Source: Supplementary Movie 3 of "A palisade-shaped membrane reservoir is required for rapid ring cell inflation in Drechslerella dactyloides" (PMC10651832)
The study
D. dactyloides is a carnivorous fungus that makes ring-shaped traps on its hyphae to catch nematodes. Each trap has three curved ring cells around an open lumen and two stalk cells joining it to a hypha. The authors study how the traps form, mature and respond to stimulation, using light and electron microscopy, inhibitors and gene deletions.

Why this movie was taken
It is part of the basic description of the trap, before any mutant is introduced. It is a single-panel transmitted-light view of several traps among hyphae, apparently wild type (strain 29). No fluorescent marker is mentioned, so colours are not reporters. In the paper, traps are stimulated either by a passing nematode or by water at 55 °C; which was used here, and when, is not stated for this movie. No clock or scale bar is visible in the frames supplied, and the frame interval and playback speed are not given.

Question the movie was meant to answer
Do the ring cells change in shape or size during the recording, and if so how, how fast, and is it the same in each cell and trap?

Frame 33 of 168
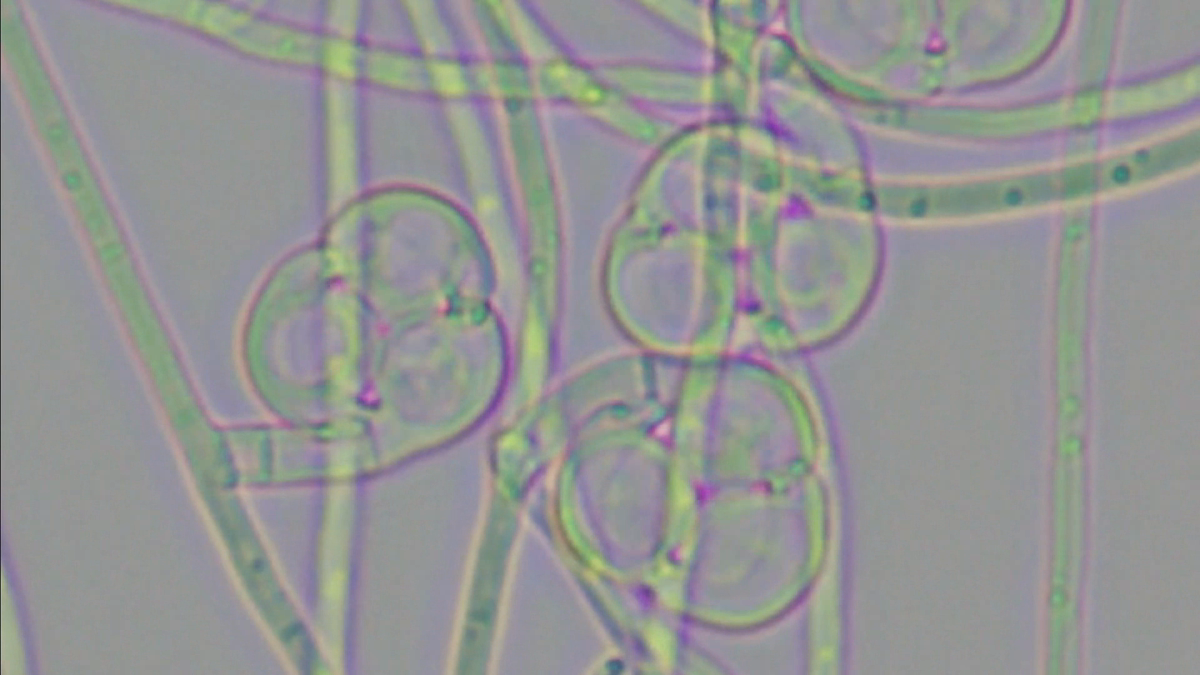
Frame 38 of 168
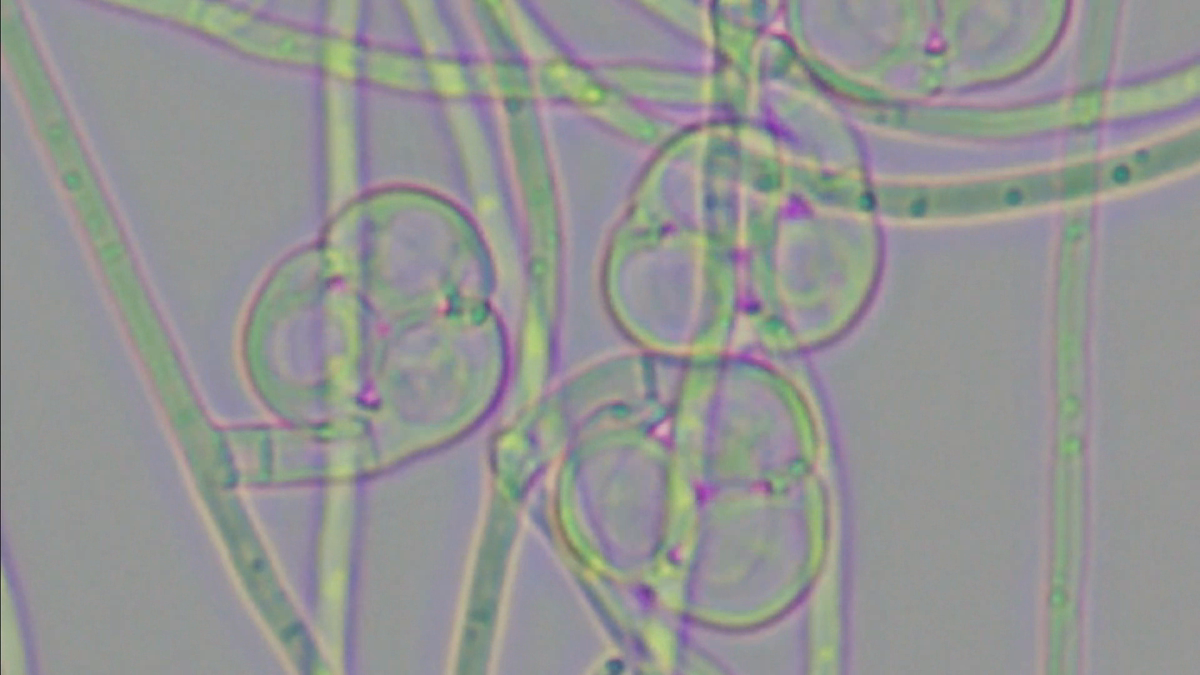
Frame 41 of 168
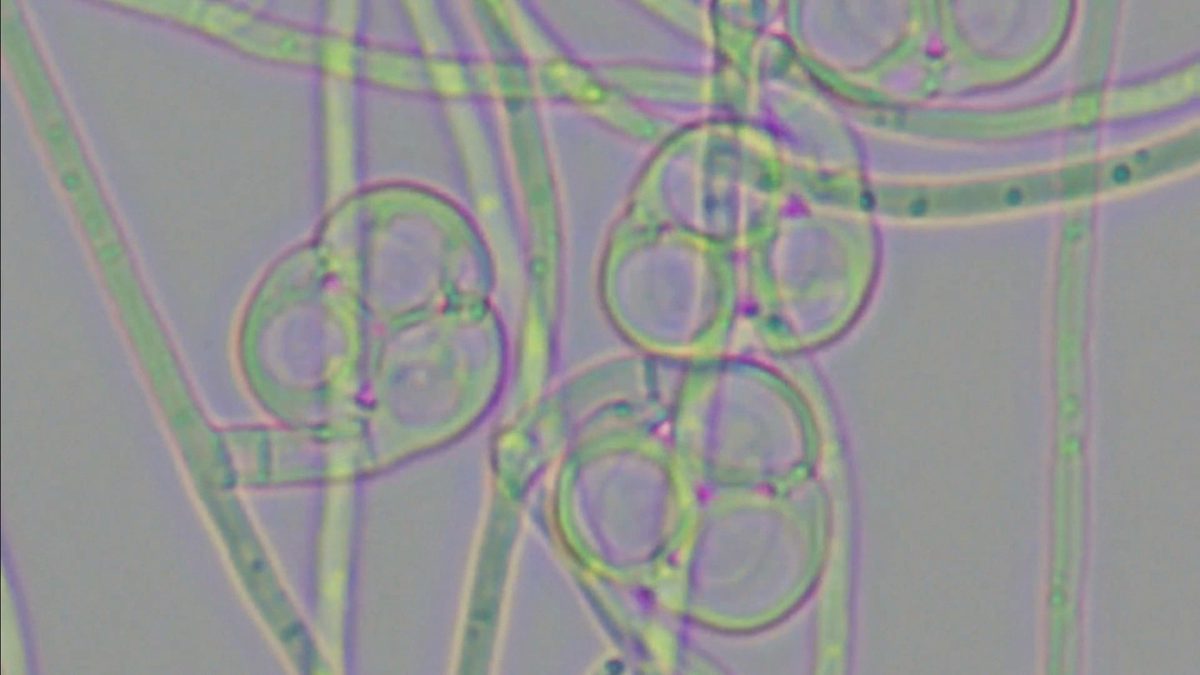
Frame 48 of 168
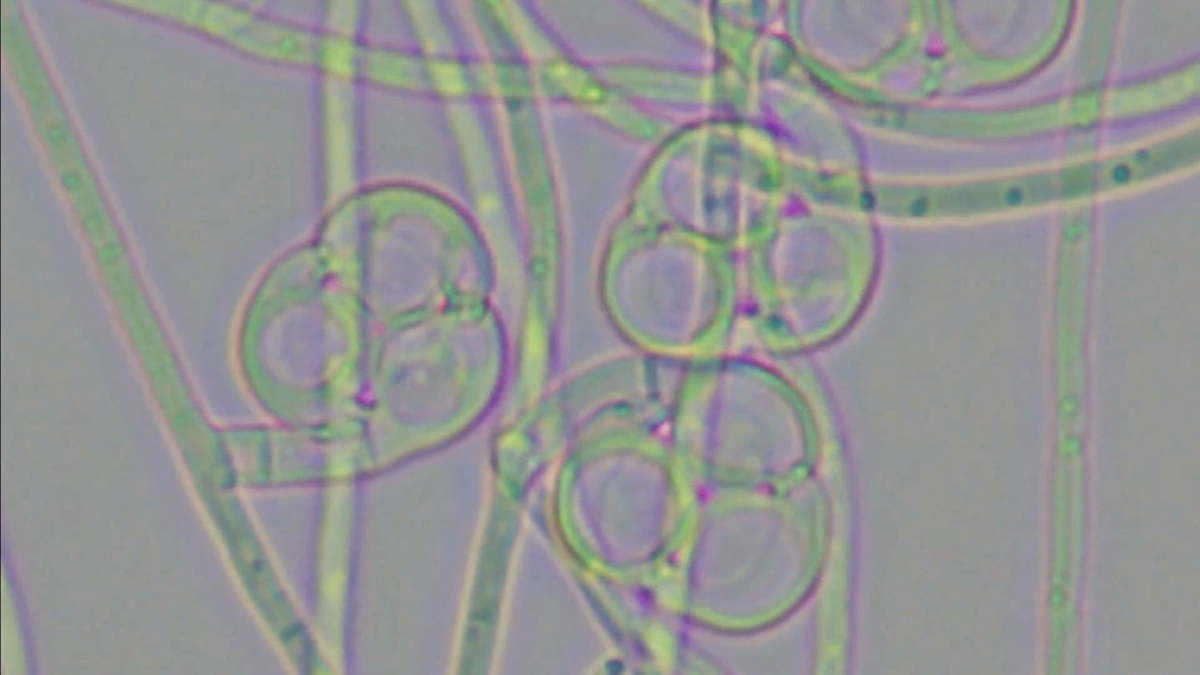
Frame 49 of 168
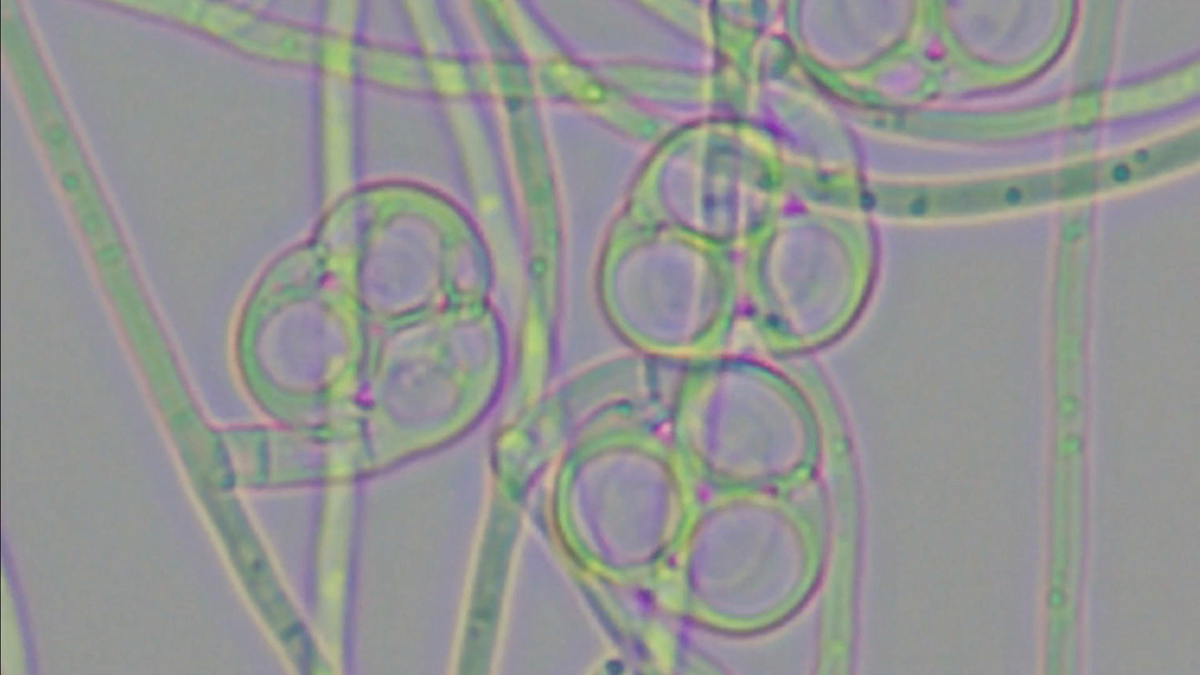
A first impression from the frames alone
The ring cell that seems to continue from the stalk is a late one to form a single clear compartment. Seen: all ring cells close in nearly the same step, but their interiors clear at different times. In the leftmost trap, the cell running on from the stalk keeps strands and granules to the end, while the opposite cell beside the stalk's near end is clear by about frame 33. In the middle trap, the cell that appears to continue from the stalk keeps a dense strand until frame 48, while a neighbour is clear at 33. In the lower trap, the cell reached through the stalk's arch is granular at 39 and rounds up by 49-54, while the cell tucked under the arch is clear at 33. Inference: cell order along the ring, perhaps age, solute content or water supply through the stalk, may set the timing of vacuole fusion. Three traps are few, the lower trap's third cell is also late, and the stalk connections are partly hidden.

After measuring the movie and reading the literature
Cell nearest the stalk clears last in traps
After a fungal ring trap snaps shut, its cells gather their contents into large clear vacuoles, and in 3 of the 3 traps that could be scored (one movie, 9 cells) the cell joined end-on to the stalk lagged behind the other two, too few traps to make this a rule.

First, what is missing. No other movie opened could be scored (0 of 4), the cells carry no labels, cell volume was not measured, and nothing tests a cause. The finding rests on nine cells in three traps of one recording.

A Drechslerella dactyloides trap closes when three ring cells swell into its opening. Here the swollen cells are hazy at first, and clear vacuoles then enlarge inside them. The question is whether the cell continuing from the stalk does this late.

Movie 2 names that cell R1, with R2 opposite and R3 the tip that fuses back. By this rule R1 is the cell the first reader chose in each trap. I measured each cell's progress from its state at frame 14 to that at frame 73. At frame 41, R1 stood at 0.44, 0.53 and 0.54, and the other six cells at 0.75-0.87. At frame 49, R1 was at 0.54-0.75 and the others at 0.90-0.96. R1 was last in 3 of 3 traps at both. A colour measure ranks R1 last at frame 41 in 3 of 3 too.

Other results go against it. At frame 33 R1 is last in only 2 of 3 traps, at frame 25 in 1 of 3. In the left trap the colour measure puts R1 ahead at frame 33, and that R1 never becomes one compartment. In the middle trap 19 of 150 variants rank R3 last. A static hypha also sharpens over the same frames. Every cell was rewritten at frames 25-49, so stale compression blocks are unlikely.

A stimulus spreading from one side is a poor fit: in the lower trap R1 and R2 are level horizontally yet differ, and the R1-R2 vertical order is reversed in the left trap. Chance remains the main rival: 1/27 for three traps, before allowing for choosing the pattern afterwards.

The nearest known paper opened, PMC9769606, reports the large vacuole forming within about 2.5 s of inflation and needing DdVam7. Only the order by cell position is left as new. The source paper's Fig. 1f shows the slow left R1 at 2 s without comment, and Supplementary Fig. 3b hints that a stalk-side cell may lag in partial inflation.

R1 is walled off first and touches the stalk. Age, water supply or solute as the cause is inference and untested. The observation is confirmed for these three traps; whether it holds more widely cannot be told.

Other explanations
1. Chance: about 0.45. With 3 traps, R1 last in all has probability 1/27 before allowing for post hoc choice.
2. Compression or focus: about 0.05. For: stepwise refresh and a sharpening hypha. Against: all nine patches are rewritten and late and clear cells lie side by side.
3. Less complete swelling of R1, a possible route to a real delay: about 0.25. For: partially inflated cells fail to form the large vacuole; left R1 never clears. Against: middle and lower R1 clear by frames 54-73. Volume was not measured.
4. Larger cells take longer: about 0.1. By eye, R1's final vacuole looks smaller than R2's in middle and lower traps; not measured.
5. Wrong identities: about 0.1, highest in the middle trap.
6. Stimulus arriving from one side: about 0.05. For: R1 is the right-most cell or level with it in all 3 traps, and in the cropped trap the right cell lags the left (0.29 versus 0.62 at frame 33). Against: in the lower trap R1 and R2 share the same horizontal position yet differ (0.54 versus 0.75 at frame 41); in the left trap they are nearly level (0.44 versus 0.76); and R1 is the lower of those two in the left trap but the upper in the lower trap, so no single direction fits simply.
Rivals 3 and 4 overlap with a real effect, so the figures do not sum to one.

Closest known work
Nearest, opened by passages: PMC9769606. Same species; time-lapse of a large vacuole forming within about 2.5 s of inflation, failing in incompletely inflated cells and without DdVam7. Left as new: only the order by cell position, R1 last in 3 of 3 traps. Its Fig. 4D,E and Movies S4-S5, which might show the order, could not be viewed.
PMC10651832 (source, opened by passages): swelling and membrane reservoir; no order found.
PMC10607529, PMC9322116, PMC11596859, PMC3924618: not opened; search openings only, no cell order there. Older closed-access work on ring closure could not be searched.

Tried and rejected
First measuring circles were misplaced by view scaling and discarded; a check uses re-centred ones. Local sharpness did not rank cells because crossing hyphae dominate it. The fourth trap was not used because its stalk is out of frame. A strict R3-R2-R1 gradient was rejected because R2 and R3 swap rank. Exact seconds were not assigned. The first reader's "clear at 33" for the lower trap's cell under the arch is too strong: it is at 0.57 then and 0.85 at frame 41. The earlier wording that all cells swell in the same step is withdrawn as unresolved.

